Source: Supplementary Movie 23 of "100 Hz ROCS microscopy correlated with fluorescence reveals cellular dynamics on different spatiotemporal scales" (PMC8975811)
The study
The authors develop rotating coherent scattering (ROCS) microscopy, a label-free laser-scattering method with about 160 nm resolution and 10 ms per image, and test it on several living cell systems.

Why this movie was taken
It belongs to the experiments in which small particles, standing in for viruses or ultrafine particulates, are added to the medium of J774 mouse macrophages, which have multiple filopodia. It is one magnified region (ROI 3), a single panel. The text links the movie to 100 nm glass beads, but a region called ROI 3 is also shown in the figure for fluorescent 120 nm polystyrene beads, so the bead type is unsure. Illumination is evanescent, reaching about 0.2-0.3 µm above the coverslip. False colour shows scattered-light intensity (dark to bright), not a fluorescent marker; the paper describes the particles as bright, in front of cellular structures. Recorded at 100 Hz; the printed clock runs from 0.00 to 1.59 s over 160 frames. Time since bead addition and scale are not given for this file.

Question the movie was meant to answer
How do individual virus-sized particles behave at the cell on the millisecond timescale?

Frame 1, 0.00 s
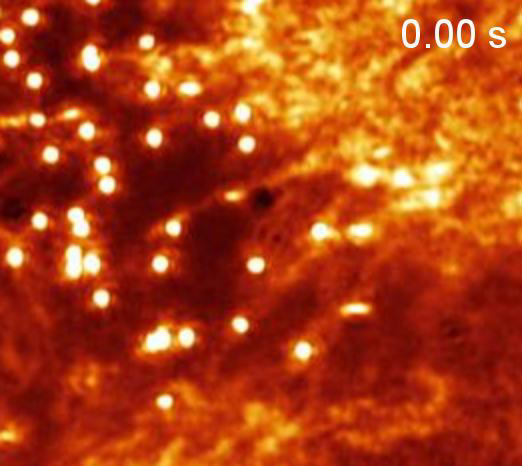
This is the underside of J774 macrophages, phagocytes that sample their surroundings with an actin-supported membrane and filopodia, in medium carrying virus-sized beads. In other work, J774 cells begin taking up polystyrene nanoparticles 5 to 10 minutes after exposure (PMC4222452), so this short movie mainly probes the steps before uptake: diffusion, collision, tethering and release. A free 100 nm bead in water should wander about 0.4 µm in the image plane in 10 ms, whereas a bound one should only jitter. The elapsed time is uncertain: the study's whole-cell movie carries these same images with a clock running five times slower, so intervals quoted from the printed clock may really be about five times longer.

At the start, a macrophage presses densely textured cytoplasm and membrane against the coverslip at the upper right, and weaker, patchy scattering at the bottom probably marks another thin cell region. Between them lies a low-scattering zone, crossed by faint strands that may be filopodia or thin edge folds. In the whole-cell view it is one of several dark windows framed by textured cell, so it may be bare glass or membrane lifted above the evanescent layer. Almost forty beads sit mostly in this zone and along the cell margin, some in touching pairs or small clusters. Most appear compact and round, hinting that they are held, but one frame cannot separate attachment to the cell from sticking to glass. Glass is a real candidate, because beads also sit still in areas with no visible cell in the whole-cell movie. The elongated bright bodies nearer the cell could be beads, adjoining beads or cellular structures.

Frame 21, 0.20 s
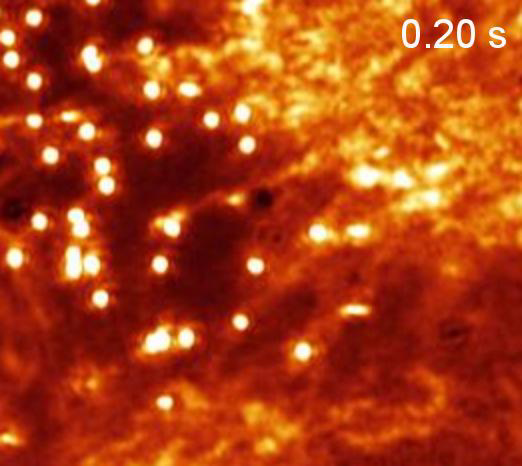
The bead population splits into a held majority and a very few mobile particles that visit the surface without staying. Nearly all the beads keep their places for 0.2 s, far too long for a free 100 nm bead to stay put, which strengthens the earlier hint of binding. Most hardly move at all, as expected of stiff attachment, possibly to glass. A few are held more loosely: a bead below the macrophage margin, one on the filopodium-like strand and one half of a touching pair shift slightly, as expected of thermal motion on a flexible tether or moving membrane.

Meanwhile one mobile signal at a time tours the low-scattering zone. It brushes the crowded group at 0.03-0.04 s, can be followed through every image from 0.06 to 0.14 s as it touches the lower cluster and then crosses the zone, and fades only at 0.02, 0.05 and 0.15 s. From 0.16 s a particle is back on the far side of the zone, passes a held pair, and abuts a bead on a strand at 0.20 s. The stretch from 0.06 to 0.14 s is probably a single bead, stepping about 0.6 µm between images and dipping in and out of the evanescent layer; the 0.16 s particle could be another. Capture cannot yet be claimed. The macrophage's texture barely changes, so this interval shows mainly Brownian encounters, with no visible uptake.

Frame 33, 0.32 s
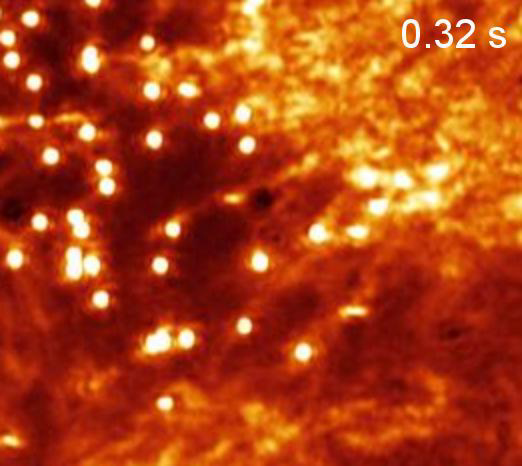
Freely diffusing beads are now touching held beads and the macrophage margin without being firmly caught. The particle abutting a held bead at 0.20 s alters that bead's outline in every image to 0.26 s, changing side around it and blurring at 0.25 s, and is gone at 0.27 s while its partner stays. That is longer than one unhindered Brownian pass, so weak adhesion, rebinding or slowed diffusion near the surface probably delayed it; capture did not last.

A second mobile bead is present at the same time. It streaks against a held bead at the macrophage edge at 0.21 s, overlaps it at 0.22 s, leaves only faint patches at 0.23-0.24 s, and from 0.25 s moves from place to place along the margin in every image, ending beside the bright bodies at the cell edge by 0.32 s. Its irregular steps of about 0.3 µm between images fit one bead wandering near the membrane, far too fast for actin-driven transport, and arrival is not yet binding.

Several held beads below the margin shift slightly, supporting flexible tethers. One also looks enlarged at 0.32 s, perhaps because a second particle overlaps it. The signal on the filopodium-like strand alternates between compact and stretched, consistent with a jittering bead or a fluctuating strand.

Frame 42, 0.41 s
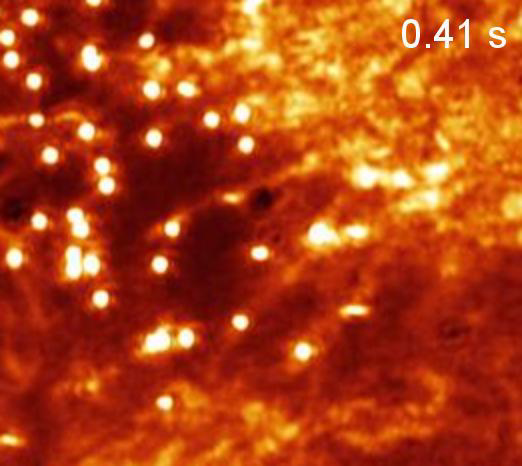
The wandering bead has reached a held bead at the macrophage edge and stays in contact with it for several images. From the bright bodies beneath the cell at 0.32 s, it dims beside them at 0.33 s, touches the neighbouring elongated body at 0.34 s, swings out between the two at 0.35 s, and meets the held bead at 0.36 s. It weakens to a smear curled around that bead at 0.37-0.38 s, then a strong paired signal returns at 0.39 s and changes orientation between 0.40 and 0.41 s. Because some signal remains at the held bead in every image from 0.36 to 0.41 s, one bead rebinding or slowed near the membrane, with a brief rise in the evanescent layer, is likelier than an exchange of beads. Stable capture is not shown.

The bead enlarged at 0.32 s shifts by about half its width from 0.38 s and becomes smaller and flatter by 0.40-0.41 s. With no separate particle seen leaving, a single bead swinging on a flexible tether, probably also changing height, now seems likelier than overlap. A bead below it also shifts, while most others hold their places and the macrophage's texture is largely unchanged.

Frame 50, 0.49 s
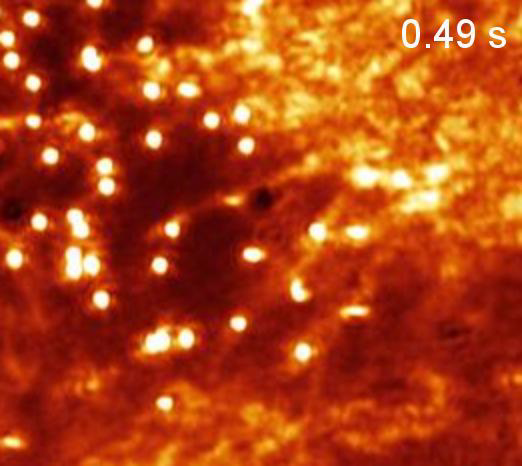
The wandering bead now leaves its held partner, so the pairing at the macrophage edge was another transient encounter rather than capture. The held bead is alone by 0.42 s, and a separate bead lies just beyond it at 0.44 s. If this is the same particle, it then drifts farther away in irregular steps: smeared at 0.45 s, only a faint patch at 0.46 s, bright again by 0.48 s, and bent within the 0.49 s exposure. The fading probably means a brief climb out of the evanescent layer, and the reversals suit diffusion near the surface better than directed transport.

Another particle visits the thin, weakly scattering region away from the main cell mass at 0.45-0.46 s, leaving only faint signal farther along by 0.48-0.49 s. Its rapid passage suggests fluid-accessible space above the glass there, though whether membrane overlies it is unclear.

The tethered beads continue to jitter, while the macrophage's texture is largely unchanged and no uptake is visible.

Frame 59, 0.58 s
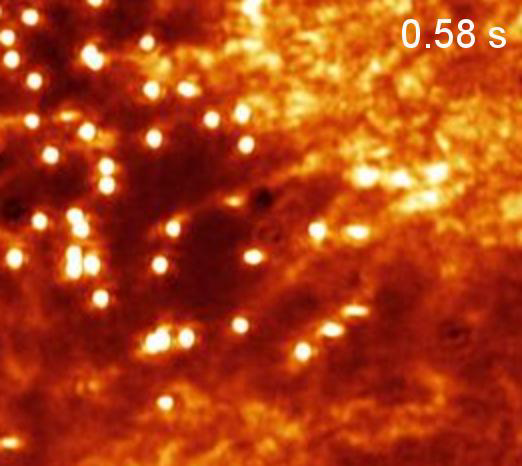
The wandering bead is still free, and it now explores the gap between two held signals in the thin region below the macrophage edge. It closes on the lower held bead at 0.50-0.51 s, fades to a patch at 0.52 s, is bright beside that bead again at 0.53 s, and disappears at 0.54 s. A streak beside the elongated body at 0.55 s becomes a bright, bent signal between the two at 0.56 s, is lost at 0.57 s, and is bright once more at 0.58 s. If this is one particle, it repeatedly rises in the evanescent field and sinks back, slowed by the nearby surface. The losses show that it is not tethered in the gap.

A second encounter occurs by the filopodium-like strand farthest from the main cell mass, so two mobile beads are present at once. Extra bright signal sits on the strand at 0.51-0.52 s, moves off it at 0.53 s, abuts a held bead just below at 0.54 s, changes side by 0.55 s, and is only a dim glow at 0.56 s. The held bead stays, so this contact again looks like collision or weak, short-lived adhesion. The strand shows no retraction that could have carried the particle, and no uptake is visible.

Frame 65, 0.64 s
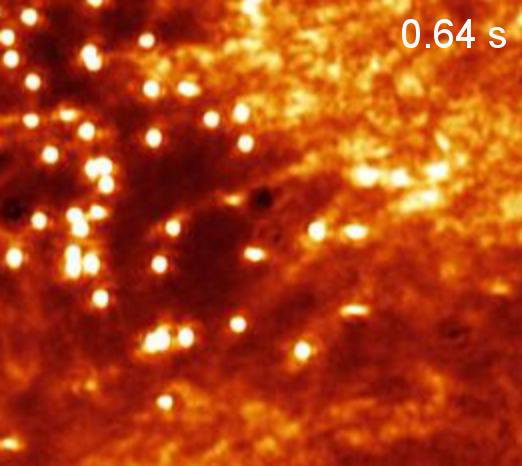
The wandering bead escapes the gap between the two held signals. It smears into an arc beside the lower held bead at 0.59 s, shows only as a dim patch farther off at 0.60 s, and is gone by 0.61 s. This acceleration and dimming fit a weakly hindered bead diffusing up out of the evanescent layer. A faint signal deeper in the thin region at 0.64 s could be its return or a different particle.

Another encounter starts at a held pair in the low-scattering zone. A dim glow touches the pair's upper bead at 0.60 s, that bead looks enlarged at 0.61 s, and the extra signal shifts around it in every image until a distinct neighbour sits alongside at 0.64 s. Such a run of contacts suggests rebinding or weak adhesion, probably bead to bead or to shared membrane, but capture is unproven. Extra signal also touches a lower pair at 0.64 s, a second visitor in the same image. The macrophage's texture barely changes.

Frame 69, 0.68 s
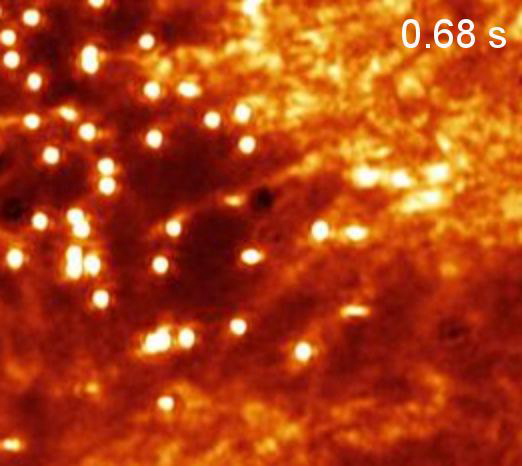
The visitors at the two held pairs detach, so the contacts seen at 0.64 s were brief encounters rather than capture. The particle beside the lower pair is gone by 0.65 s. In that exposure, extra signal flanks both beads of the upper pair, so either its neighbour swept around them or the second visitor joined it. By 0.66 s only a dim patch remains past the lower bead, and by 0.67 s the pair is alone, in its original place. Weak contact followed by diffusion up out of the evanescent layer fits this quick exit; internalisation would not be expected to remove a bead between one image and the next.

The faint signal deeper in the thin region becomes a compact bead at 0.65 s, probably sinking toward the coverslip, then leaves at most a diffuse glow nearby at 0.66 s and is gone by 0.67 s. Whether it is the earlier wanderer remains unknown.

The signal on the filopodium-like strand dims, then returns compact and tilted at 0.68 s, as expected of a loosely held bead or a fluctuating strand. The macrophage's texture is largely unchanged.

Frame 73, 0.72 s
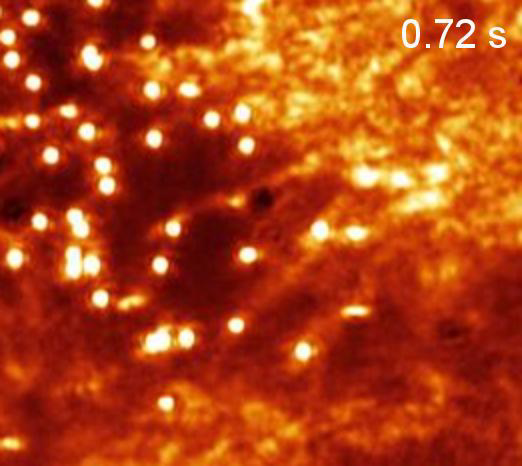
Between visits, the low-scattering zone holds almost only bound beads, until a new mobile particle drops in at 0.72 s. It appears as a dim streak beside the lowest bead of the crowded group of held beads, where nothing was visible at 0.71 s. A faint glow touched that same bead at 0.70 s, so one particle may have skirted it, risen out of the evanescent layer and come back, though two separate particles fit equally well. Its smeared, weak signal suggests it is still diffusing above the glass, with no sign of capture.

The bound beads show that attachment is not equally stiff. The upper bead of one pair shifts sideways by 0.71 s while its partner stays put, one touching pair changes its tilt by 0.72 s, and the bead below the macrophage margin moves slightly and becomes rounder. Such independent steps suit separate, flexible tethers better than shared drift or movement of the whole cell. The macrophage's main texture is largely unchanged, and no uptake is visible.

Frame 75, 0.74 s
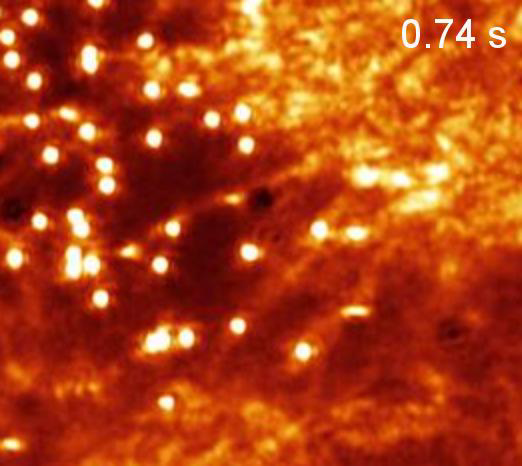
The mobile bead keeps diffusing through the low-scattering zone and is not captured by the beads it passes. The streak seen beside the lowest bead of the crowded group becomes brighter and more compact at 0.73 s, less than one bead-image width away and with a short tail. By 0.74 s a dimmer, wedge-shaped signal lies almost three widths away, about 0.85 µm, between the crowded group and a single held bead. If this is one particle, it probably sank deeper into the evanescent field and then took a long step while rising again. That is about twice the typical step expected of a free 100 nm bead in 10 ms, so either the images are spaced more widely than the printed clock implies or a second particle has appeared. In either case the brief compactness did not mean tethering.

The bound beads respond only locally. The touching pair near the macrophage margin turns more upright, the signal on the filopodium-like strand flattens, and a few single beads shift slightly. Thermal motion on flexible tethers still explains this, and the macrophage's texture shows no sign of uptake.

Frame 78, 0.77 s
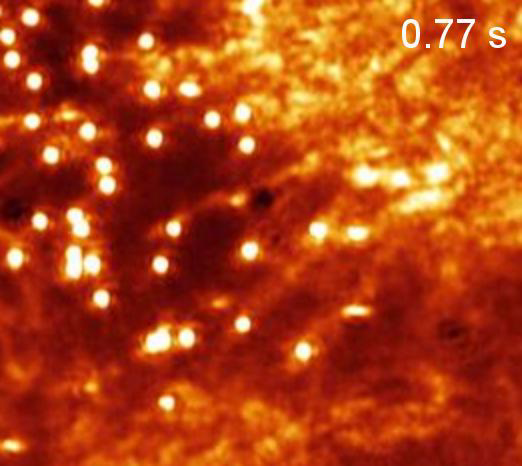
The mobile bead brushes past another held bead without being caught. At 0.75 s a dim streak touches the single held bead beyond the crowded group. By 0.76 s that contact is gone and the held bead is unmoved, so this was at most a glancing encounter. A weak, short streak appears farther along at 0.77 s, beside a different held bead. It could be the same particle, nearly lost from the evanescent layer at 0.76 s and now sinking back, or a new arrival.

The bead beside that new streak shifts by about a third of its width over 0.75-0.77 s. Because the shift starts before the visitor appears, thermal swing on a flexible tether explains it better than a collision. A signal on the strand farthest from the main cell mass fades from 0.76 s to a faint patch at 0.77 s, probably because a loosely held bead has lifted, though detachment is possible. The macrophage's texture still shows no uptake.

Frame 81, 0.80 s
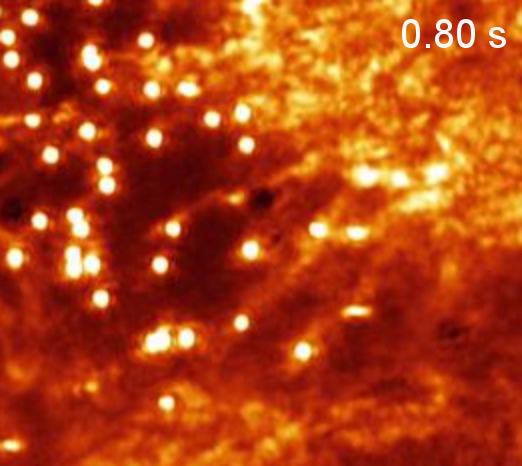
Mobile beads keep colliding with bound ones in the low-scattering zone, and none is retained. The faint visitor of 0.77 s probably moves to the neighbouring held group: a bright streak approaches its outer bead at 0.78 s, extra signal wraps that bead at 0.79 s, and by 0.80 s the bead is alone in its original place. Contact lasting one or two images suits a Brownian encounter or very weak adhesion.

A second particle smears against a held bead near the farthest strand at 0.78 s and has left by 0.79 s. A compact bead then appears at 0.80 s below the tilting pair near the macrophage margin, where none was visible before. It could be the same particle after a long step, or another sinking into the evanescent layer; binding is unproven.

The farthest strand's signal returns, brighter and elongated, at 0.79 s before dimming again. This weakens the earlier detachment idea and favours a fluctuating strand or loosely held bead, perhaps with the passing particle overlapping it. No uptake is visible.

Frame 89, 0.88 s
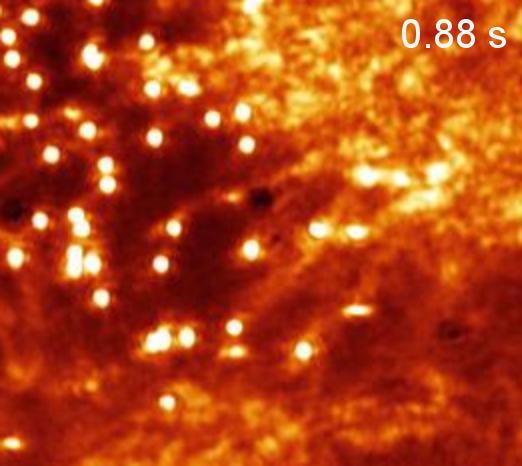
The bead that looked compact at 0.80 s was not bound: it has probably moved to the macrophage margin, where it meets a held bead again and again. A smeared particle nears that bead by 0.81 s, leaves only a faint streak at 0.83 s, touches one side at 0.84 s, glows weakly beneath at 0.85 s and lies on the far side by 0.87 s. By 0.88 s only extra diffuse signal remains along the cell edge. Near-surface diffusion with weak contacts or rebinding fits this roaming, though successive visitors are possible.

A second particle smears beside the lower crowded group at 0.81 s and vanishes. One reappears at 0.85 s and closes on another held bead by 0.88 s. That held bead had already begun shifting, so tether motion again explains it better than a collision.

The farthest strand's signal regains compactness from 0.83 s and stays, further favouring a fluctuating strand or loosely held bead over detachment. No uptake is visible.

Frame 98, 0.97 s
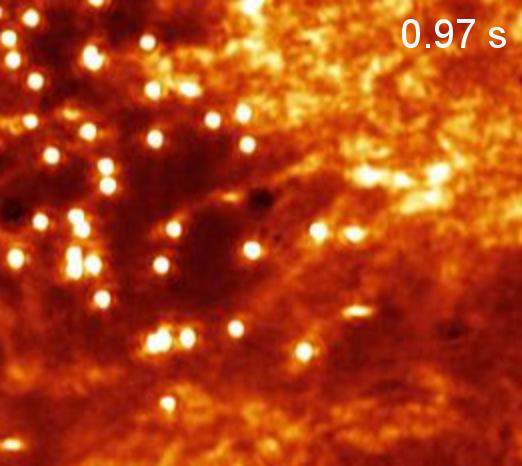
The particle that had closed on a held bead by 0.88 s is not captured but hops on toward the next one. It fades just past the first bead at 0.89 s, returns as a smear at 0.90 s, and only a faint patch remains between the two at 0.91 s. Stronger diffuse signal then flanks the second bead at 0.92 s, stretches out below it at 0.93 s, and weakens by 0.94 s. If this is one particle, it probably diffused partly out of the evanescent layer as it brushed past. The second bead had some glow on that side beforehand, however, so membrane beneath it could contribute.

At the macrophage margin, the repeatedly visited bead is already alone by 0.89 s and keeps the same outline to 0.96 s, so its visitor has left. Another visitor appears among the held beads far from the main cell mass only at 0.96 s, and faint extra signal returns beside the margin bead at 0.97 s.

By 0.97 s, the low-scattering zone again holds almost only bound beads, still jittering locally. The elongated body at the margin also shifts and rounds slightly, suggesting a loosely held bead. No uptake is visible.

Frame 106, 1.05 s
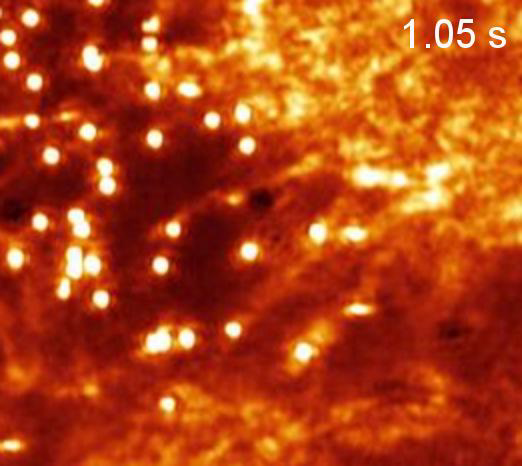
Several mobile beads now reach the held ones, and one lingers long enough to be a candidate for weak tethering. It appears compact below the crowded group at 1.00 s, steps against the group's lower edge by 1.01 s, and in every image to 1.05 s stays within about a bead width, changing shape. A free bead should have wandered off in that time, so weak adhesion or rebinding probably holds it, but the 0.20-0.26 s visitor stayed about as long and still escaped.

In the thin region, another bead appears at 0.98 s and approaches a held bead in steps. It abuts it at 1.02 s, is more than two widths away from it at 1.03 s, and abuts it again at 1.04 s, so this is repeated collision rather than one lasting contact. By 1.05 s only diffuse glow remains beside the held bead, suggesting that the visitor is lifting out of the evanescent layer.

Near the macrophage edge, a particle leaves a held pair, passes a neighbouring bead by 1.01 s and then shows only faintly; the two-lobed signal above that neighbour at 1.05 s may be its return or a new arrival. A fourth particle smears through the open part of the low-scattering zone at 1.01 s, so several are mobile at once. No uptake is visible.

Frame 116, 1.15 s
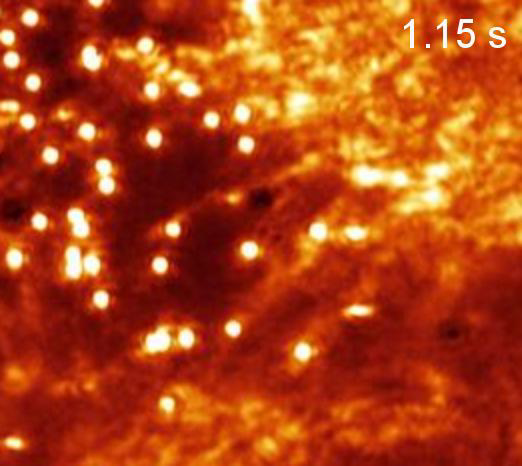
The candidate tether fails: the bead that had lingered against the crowded group's lower edge is already gone at 1.06 s while the group stays put, so its stay of five or six images was another reversible contact. The glow beside the held bead in the thin region also fades then, consistent with that visitor diffusing away.

Near the macrophage edge, mobile signal keeps returning to one held bead. It smears to one side at 1.07 s, leaves two separate signals at 1.08 s, sits compactly above the held bead at 1.10 s and merges with it at 1.11 s. By 1.12 s that place is empty and extra signal lies on the other side, where patchy streaks reappear at 1.15 s. One bead rebinding weakly or several visitors could explain this, and fluctuating membrane may add signal.

Toward the farthest strand, a second mobile bead touches one held bead at 1.13 s and the bead on the strand at 1.14 s, and lies as a short streak just above the strand at 1.15 s. At 1.14 s another particle abuts the tilting pair in the same image, so at least two beads are mobile. The strand's bead had already shifted by 1.13 s, favouring tether or strand motion over a collision. No uptake is visible.

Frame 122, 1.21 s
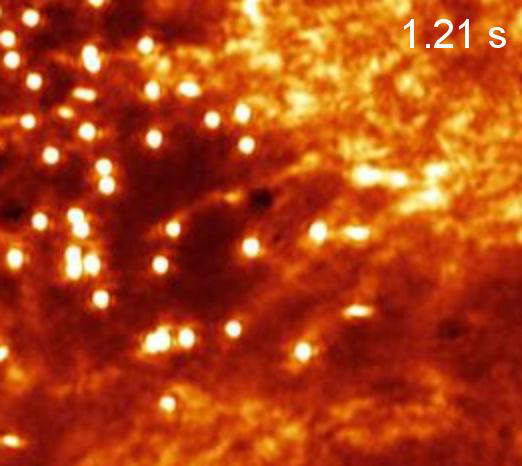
The mobile bead near the macrophage edge makes one more brief contact, then apparently moves off along the low-scattering zone. The patchy streaks of 1.15 s become a signal abutting the held bead at 1.16 s, and by 1.17 s that bead is alone. A smeared particle then appears below the neighbouring touching pair at 1.18 s, stays within a fraction of a bead width at 1.19 s, fades to a small patch at 1.20 s, and is bright again about one and a half widths away at 1.21 s, drawn into a streak. If this is one bead, it probably dipped out of the evanescent layer and back, slowed near the surface but not tethered.

The streak above the farthest strand is gone by 1.17 s, when a small spot appears nearby for a single exposure. That spot could be the same particle or another source of the later track. Extra signal flares along the strand at 1.18-1.19 s and subsides, from a visitor or strand fluctuation. The bound beads stay attached, with slight jitter, and no uptake is visible.

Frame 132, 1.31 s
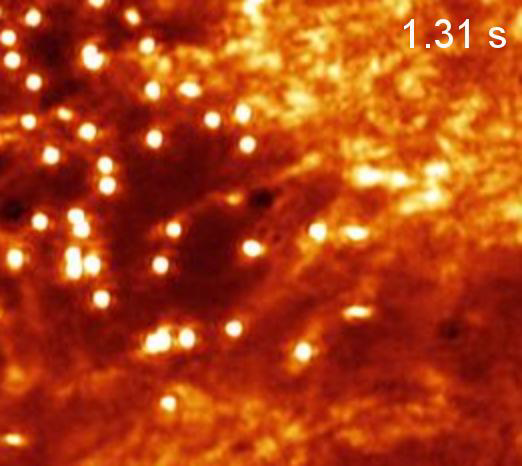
Visiting beads are still meeting held ones without being retained, and the macrophage margin itself now seems to be between visitors. The streak below the touching pair is gone by 1.23 s, when faint signal touches that pair's underside, so the bead probably drifted up to it and out of the evanescent layer. That supports slowed diffusion over tethering.

Elsewhere, a particle appears beside a held bead below the farthest strand at 1.24 s, lies on its opposite side by 1.26 s and is gone by 1.28 s. Extra signal flanks the touching pair at 1.26 s too, so at least two mobile particles are probably present. A bead then abuts the held bead on the strand at 1.29 s but has left by 1.31 s, when another appears far from it near the upper held beads, perhaps a new arrival.

Each held bead keeps its place after contact, while signal along the strand flickers, consistent with fluctuating membrane. No uptake is visible.

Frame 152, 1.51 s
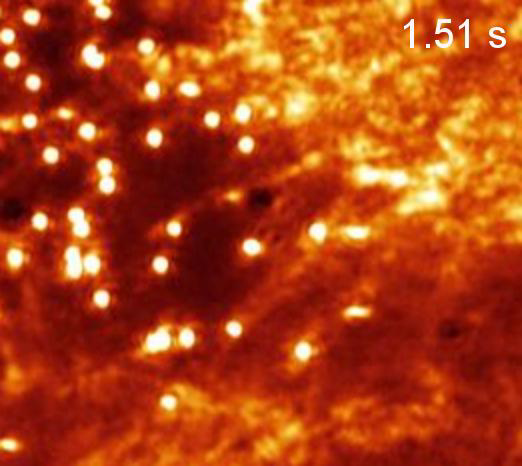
The low-scattering zone now yields its best candidate for real capture. The visitor near the upper held beads at 1.31 s moves in short steps toward the edge of the region at 1.32 and 1.33 s, each less than about one bead width, and comes to rest against a held bead there at 1.34 s. The unbroken path makes it very likely the same particle. It is there in every image to 1.51 s, shifting only about 20 nm between images, as the looser held beads do. This stay of about 170 ms by the printed clock is more than twice the longest earlier contact, so the bead has probably bound its neighbour, shared membrane or the glass. Longer watching is needed to rule out slow release.

Other visitors still fail to stay. One lies beside the strand's held bead at 1.32-1.33 s, one abuts a held bead in the middle of the zone at 1.36 s and is reduced to a faint streak at 1.37 s, and extra signal joins another held bead near the strand for one image at 1.39 s. From 1.40 to 1.51 s no clear free visitor appears, and the held beads only jitter. Just inside the macrophage margin, a patch of scattering brightens modestly and a small spot beside it strengthens from about 1.43 s, probably from membrane or cytoplasmic rearrangement near the glass. No uptake is visible.

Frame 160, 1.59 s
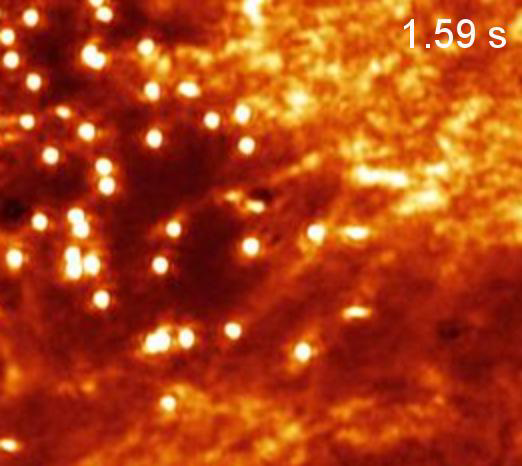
Free beads are still visiting the surface while bound ones stay put, so the movie ends with the same split between the two. A smeared particle approaches a held bead below the farthest strand at 1.53-1.54 s, merges with its signal at 1.55 s, lies on its upper side at 1.56 s, and sits beside the strand's held bead at 1.57 s. A bead at the region's edge at 1.58 s is probably the same one; it is gone by 1.59 s. A different particle, too distant for a single path, works around the filopodium-like strand nearer the macrophage: extra signal brightens the strand at 1.56 s, a bead abuts it at 1.57 s, lies to one side at 1.58 s, and is stretched on the far side by 1.59 s. The strand does not retract, so diffusion and weak contact explain this better than active transport.

The capture candidate persists, now for about 250 ms by the printed clock, strengthening the case for binding, though to what remains unknown. The small spot inside the macrophage margin fades by about 1.54 s, so it was probably a reversible membrane or cytoplasmic fluctuation, while the patch beside it stays modestly bright. No uptake is visible.

